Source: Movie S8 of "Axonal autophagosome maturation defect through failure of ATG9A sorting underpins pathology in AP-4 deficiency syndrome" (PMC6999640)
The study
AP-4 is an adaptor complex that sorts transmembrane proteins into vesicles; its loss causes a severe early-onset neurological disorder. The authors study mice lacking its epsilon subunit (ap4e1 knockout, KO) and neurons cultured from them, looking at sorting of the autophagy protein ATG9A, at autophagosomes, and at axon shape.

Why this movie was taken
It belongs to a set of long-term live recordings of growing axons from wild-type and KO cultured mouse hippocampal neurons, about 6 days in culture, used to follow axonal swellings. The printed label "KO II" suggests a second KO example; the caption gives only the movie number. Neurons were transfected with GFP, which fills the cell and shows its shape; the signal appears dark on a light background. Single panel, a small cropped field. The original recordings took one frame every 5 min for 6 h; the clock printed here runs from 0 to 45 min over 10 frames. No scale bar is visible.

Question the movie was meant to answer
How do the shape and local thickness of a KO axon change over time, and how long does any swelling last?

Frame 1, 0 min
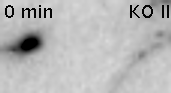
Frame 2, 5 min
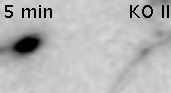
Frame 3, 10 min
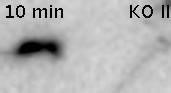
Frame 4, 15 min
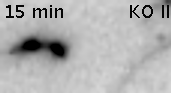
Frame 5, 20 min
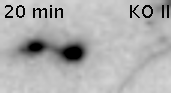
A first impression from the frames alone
The lasting swelling appears to be the unemptied remnant of the axon's own leading bulb. Seen: one bulb ends the visible shaft (frames 1-2), buds a forward lobe (frame 3), and the two part along a thinning neck (frames 4-5). The front then travels on, while the older bulb stays in place through frame 10. Known: paused growth cones accumulate cytoplasm, and AP-4 loss is associated with axonal swellings. Inference: such a swelling could be born at the tip when a paused growth cone restarts without emptying, rather than forming along a mature shaft from a transport jam. If general, swellings would mark former pause sites. Alternative: the bulb was already a shaft swelling, and a growth-cone-like wave or bolus passed out of it along an undetectably thin axon.

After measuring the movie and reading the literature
Axon swelling is left behind by growing tip
In one mouse axon lacking AP-4, the advancing tip divides and leaves part of itself behind as a lasting swelling, as the authors already reported; whether a pause of the tip helps cause this is not shown.

The first reader saw correctly. In Movie S8 one bulb at the end of the visible axon becomes two-lobed and parts into a bulb that stays and a front that travels on.

The decisive evidence is in another movie. S8 is a pixel-identical crop of the 6 h knockout recording S4, frames 41-50. The earlier frames show the bulb as the axon tip, advancing over ground with no visible axon ahead. A shaft swelling with a wave passing out of it is therefore unlikely, although no membrane marker exists to exclude an invisible axon. The swelling is still in place at the end, 135 min after it was first separate.

The number of axons is small. 'KO I' (S7) and 'KO II' (S8) are the same axon, and both WT crops come from one WT axon: one axon per genotype. Of five knockout swellings tracked from birth, three come from a split of the tip and two first appear behind it. The WT axon also splits at its tip, but three of three residues followed faded within 15 min, one site reappearing during a later retraction. Not every knockout residue lasts: one lobe vanished within 5 min, and two swellings faded within the recording. In these two axons the visible difference is persistence. Its cause is not tested here.

The reader's pause idea is undecided. Before the S8 split the tip slowed briefly (percentile 0.35 of that axon's own 15 min steps), and two other sites followed stalls, but three did not; the six together are not slower than chance (p = 0.20). A pause is not sufficient, since a 70 min WT stall with retraction left nothing lasting. My first version of this test used windows running past the split and overstated the case against pausing; it was replaced.

'Unemptied' is too static for some. Two of five swellings grew after the tip had gone, one stayed level or shrank slightly, and two faded. Saturation and a stage shift make the growth only suggestive.

The paper already reports the core result: swellings emerge directly from, or close to, the advancing growth cone, do not move and last for hours, while WT swellings are smaller and brief. Figure 6a shows this axon and 6b such a split. Supplementary Figure S6A was not available. The nearest other paper opened, PMC5940238, describes swellings in AP-4 knockout neurons but, in the passages read, not their birth. No pause-remnant account was found.

The finding is real, but it is the authors' own result.

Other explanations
1. Pre-existing shaft swelling with a wave or bolus leaving along an invisible axon. For: thin shafts are faint and no membrane marker exists. Against: S4 shows the same bulb at the tip through frames 31-42, moving over ground with no visible axon, with shaft behind it. About 0.03.
2. Pause remnant (a cause of the tip birth, not an alternative to it). For: D was preceded by brief slowing (percentile 0.35; 0.26 in the 10 min window), C and F by stalls (0.25, 0.07), and a faint residue follows the stall of frames 1-6. Against: A 0.52, B 0.46, E 0.70; group p = 0.20; the stall near x 490 left only a faint, fading swelling (C, peak 99 px); the WT stall left nothing lasting. About 0.25 as a general rule.
3. Transport jam in a mature shaft. For: B and C, 2 of 5, were first seen behind the tip, and sizes change after birth. Against for S8: visible birth at the tip. About 0.01 for S8; open for B and C.
4. Artefact. Consecutive parent frames match exactly. Stage shift (about 25 px, mostly frames 31-37) moves static objects together and cannot split a bulb. Saturation limits amounts. About 0.01.

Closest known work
PMC6999640 (source; passages and Figures 5 and 6 opened): same axon, same event, same conclusion about birth at the growth cone. Left over: the pause idea (undecided) and size gain after deposition (suggestive).
PMC5940238 (opened, passages on swellings): nearest other paper; an AP-4 epsilon KO mouse with axonal swellings in brain and cultured hippocampal neurons. In those passages the evidence is static, with no birth at the growth cone.
PMC7837115 (abstract opening only): ATG5 loss accumulates axonal ER; related to content only.
PMC4529215 (abstract opening only): Wnt-induced growth-cone pausing and enlargement; no swellings left behind mentioned.
Searches 16, 17, 30, 36 and 37 returned no pause-remnant paper; they match titles and abstracts only.

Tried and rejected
First S4 tip tracker jumped to a second neurite near x 720; its KO numbers were discarded for a guided track. My first tip-speed percentiles (A 0.49, B 0.22, C 0.25, D 0.48, E 0.80, F 0.41) used windows partly after the split, which biases against a pause; replaced by pre-birth windows, which weakened the case against pausing. No drift correction was applied to tip speeds. Whole-bulb GFP accounting was dropped because cores saturate. S7 is not counted as an independent repeat.

